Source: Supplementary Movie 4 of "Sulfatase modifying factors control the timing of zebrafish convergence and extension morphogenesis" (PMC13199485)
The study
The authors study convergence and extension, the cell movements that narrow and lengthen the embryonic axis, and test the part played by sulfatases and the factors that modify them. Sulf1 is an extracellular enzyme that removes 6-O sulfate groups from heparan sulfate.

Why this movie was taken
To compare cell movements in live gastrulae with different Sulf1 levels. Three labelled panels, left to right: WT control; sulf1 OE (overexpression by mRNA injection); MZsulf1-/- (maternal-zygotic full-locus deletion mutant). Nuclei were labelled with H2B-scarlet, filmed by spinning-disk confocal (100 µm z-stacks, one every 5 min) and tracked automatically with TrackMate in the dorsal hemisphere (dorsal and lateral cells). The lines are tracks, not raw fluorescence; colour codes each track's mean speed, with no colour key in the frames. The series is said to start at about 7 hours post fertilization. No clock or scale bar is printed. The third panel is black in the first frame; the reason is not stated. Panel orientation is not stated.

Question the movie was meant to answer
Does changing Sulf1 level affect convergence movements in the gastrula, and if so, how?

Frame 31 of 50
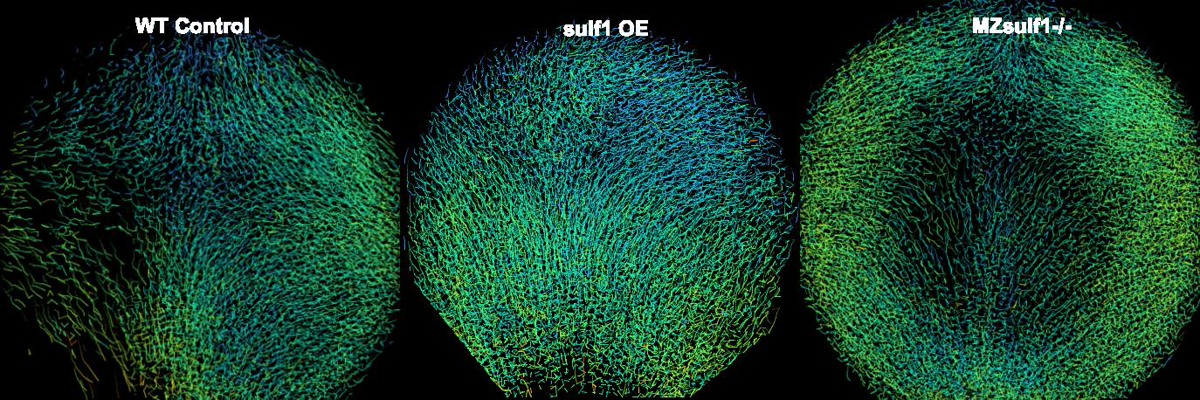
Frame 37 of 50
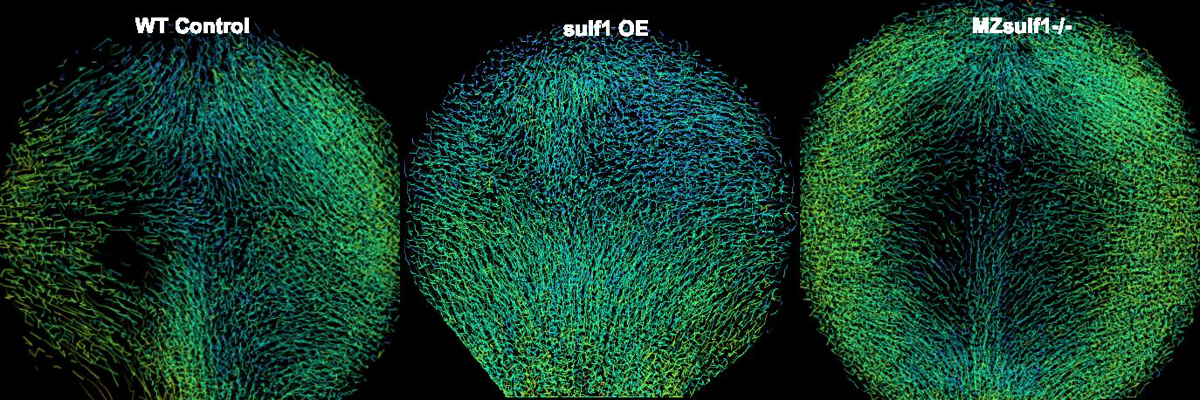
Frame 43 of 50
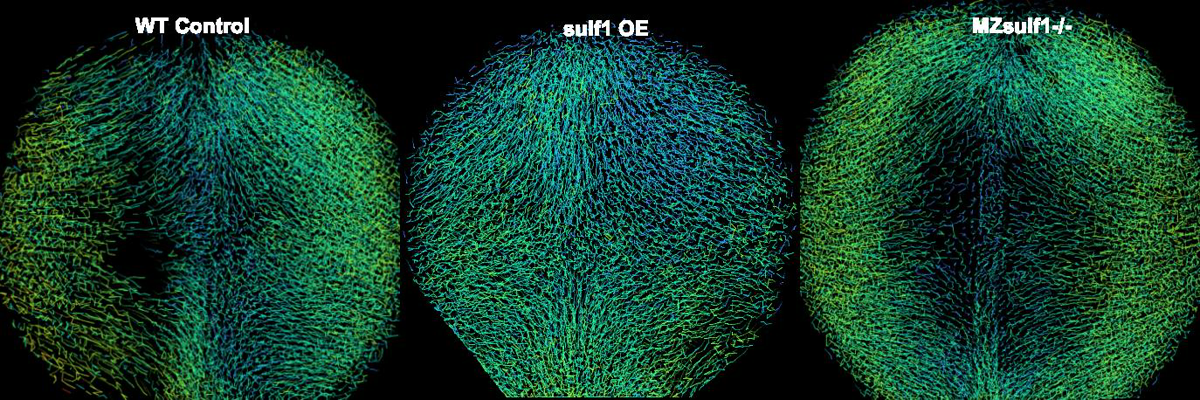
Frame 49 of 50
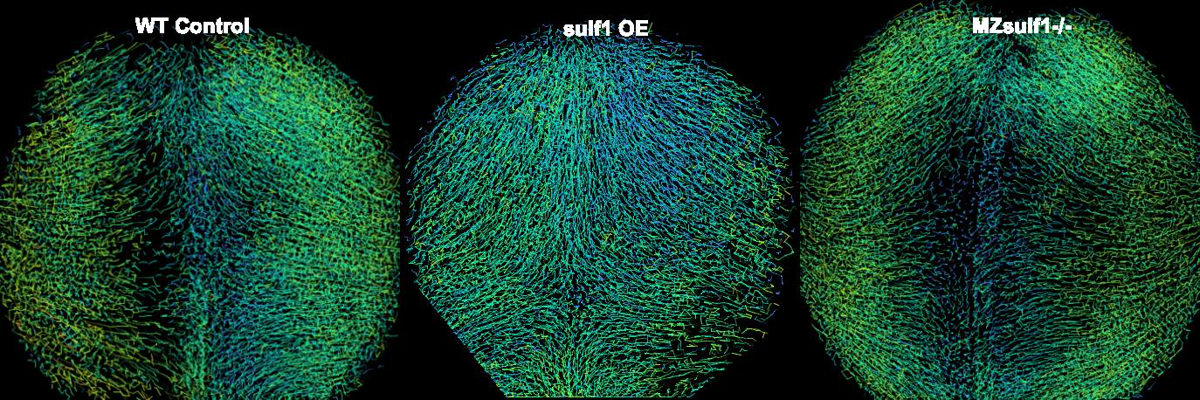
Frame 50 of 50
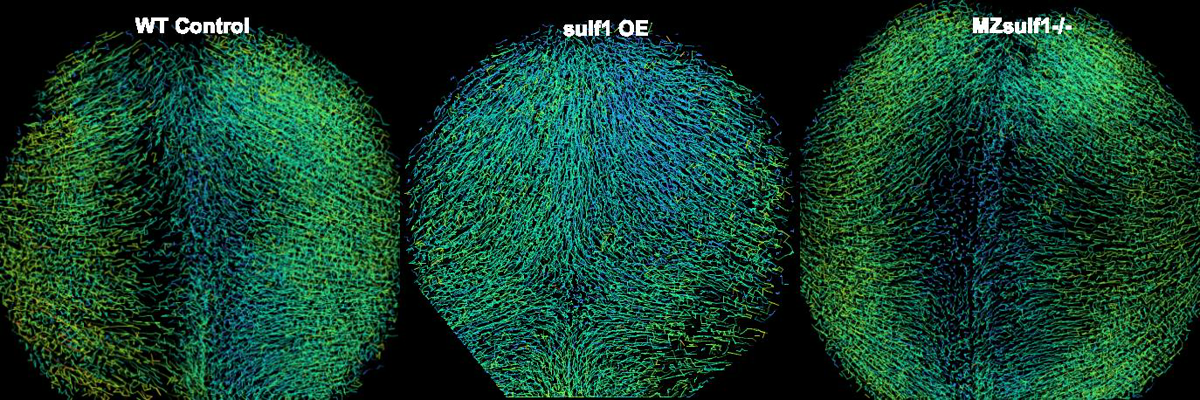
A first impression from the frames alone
The divergence zone of the axis travels vegetally as a saddle-shaped flow, and may follow the end of epiboly. Seen: animal and vegetal fans part at a zone of short tracks high on the embryo around frames 37-40. The zone then shifts steadily vegetally and ends in the lower half as a clear saddle, with cells entering from both flanks and leaving toward both poles. It shifts much less in the wild type and mutant over frames 37-43. Inference: a zero-velocity point need not be a fixed group of cells. The OE margin leaves the view at about frames 29-33, so losing the vegetal drift of epiboly could move the point vegetally even if axial extension rate stays constant. Excess Sulf1 would then matter by making epiboly and extension overlap differently. Embryo pitching would produce the same shift.

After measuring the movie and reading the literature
Where the body axis parts slides tailward
The point where midline cells part toward head and tail slides tailward in a fish embryo with extra Sulf1, but it does so in 9 of 10 embryos filmed, including both normal ones, and one view cannot separate a true tissue change from tilting of the whole embryo.

During gastrulation the fish axis lengthens from its middle: dorsal cells above a certain level move toward the head, those below it toward the tail. The first reader saw this divide slide tailward in the sulf1-overexpressing embryo and linked it to the end of epiboly. The decisive test, several such embryos followed in embryo-fixed 3D coordinates, cannot be run on these films.

The slide is real in the one overexpressing embryo. Signed velocities recovered from the growing tracks put the point of zero head-tail motion at y=140 in frame 28, 222 in frame 37, 290 in frame 43 and about 307 from frame 46, barely changed by window size. The flow there is a saddle. The point moves about 11 px per frame while mean midline flow stays near 2, and tracers in the averaged flow turn back as it passes. It is a feature of the flow, not a fixed cell group.

It is not special to excess Sulf1. Nine of ten embryos shift more than 50 px over frames 33-48; sumf1+sumf2 overexpression does not. Over frames 38-48 the neighbouring wild type moves 77 px, the overexpressing embryo 76, the second wild type 94 and the Sulf1 mutant only 18.

In the overexpressing embryo the likely cause is changing common drift: axial stretching stays near 0.04 per frame while drift goes from tailward to headward. Removing a rotation fitted only to lateral cells cuts its late shift from 76 to 22 px, and cuts the longer shift by at least half in 7 of 9 embryos. Pitching of the embryo is therefore a strong candidate, with waning epiboly adding to the early part.

Several measurements go against a purely rigid account. In both wild types more than half of the late shift remains (47 and 55 px). Late drift is even across the embryo in only 4 of 10. The correlation between saddle and lateral drift weakens once the shared trend is removed, and stretching falls in all ten. A real change in extension may contribute. Margin exit is no clean clock either: it precedes the saddle's passage of mid-height by 6 to 18 frames (rho 0.66, p=0.08, n=8).

The source paper measures sideways displacement only and excludes midline cells (figures). The saddle itself is published in PMC8481280, and a border between anterior and posterior flows in PMC6917746. What remains is its travel, seen in lab coordinates with cause untested, so the score is low.

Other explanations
1. Waning epiboly alone (reader's inference). For: early drift falls off laterally (OE f27: 4.1, 4.0, 3.5, 2.7 px/frame), unlike a rigid roll. Margin exit and the saddle passing mid-height are weakly ordered together in 8 usable embryos (rho 0.66, p=0.08), and mounting tilt affects both. Against: lags run from 6 to 18 frames, lateral drift reverses sign in 6 of 10, and margin exit is not blastopore closure. Contributes early: 0.7; sufficient alone: 0.15.
2. Excess Sulf1 makes epiboly and extension overlap differently. For: the OE margin exits at f30 against f19-20 beside it; the paper measures reduced convergence and a shorter axis in sulf1 OE. Against: both WT controls shift as far late, Movie 2 WT exits at f33, the OE residual after subtraction (22 px) is below both WT (47, 55), and n=1 OE. Needed test (several OE embryos in embryo-fixed coordinates) cannot be run. 0.06.
3. Real change or asymmetry of extension. For: 47-55 px left in WT controls; strain rate falls in 10 of 10. Against in OE: strain rate flat across f38-43. Main late cause in OE 0.2; in WT about 0.4.
4. A fixed cell group migrating tailward. Against: point outruns the flow; averaged tracers cross it and turn back. 0.03.
5. Rendering, tracking or layer-mixing artefact. Against: stable to settings in OE, WT and Movie 2 WT; seen in 9 of 10. For: MZsulf1 and sumf1 OE vary with settings, and the 2D overlay mixes layers of a 100 um stack. 0.07.

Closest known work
PMC8481280 (opened), nearest: zebrafish velocity maps 7.5-12 hpf describe 'a divergent point or saddle at the dorsal midpoint from where cells translocate either anteriorly or posteriorly'. Same: the saddle, stage and view. Differs: in the passages read its position over time is not followed, and there is no Sulf1 manipulation.
PMC6917746 (opened): border between anterior and posterior flows drawn on whole-embryo maps; a separation of flows strongest around 9 hpf; meridional motion is epiboly before, and extension after, epiboly ends. Differs: travel of the border not measured in the passages read.
PMC12975908 (opened): review; nothing on a moving saddle in the passages matched.
PMC13199485 (source, opened): ML convergence only.
Left as new: only the travel of the point in lab coordinates, whose cause is untested.

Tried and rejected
OE specificity: rejected by both WT controls. Rising extension rate: it falls in 10 of 10. Margin exit as a clock: lags 6-18 frames, rho 0.66, p=0.08, n=8. Saddle-drift correlation as proof: weakened by differencing. Rigid pitch as the whole story: leaves 47 and 55 px in WT controls and explains little flow variance. Mid-height crossing times of sumf1+sumf2 OE (never crosses) and of the double mutant (spurious jump at f26-27) were dropped. The MZsulf1 last-frame jump (227 to 262) is not trusted.

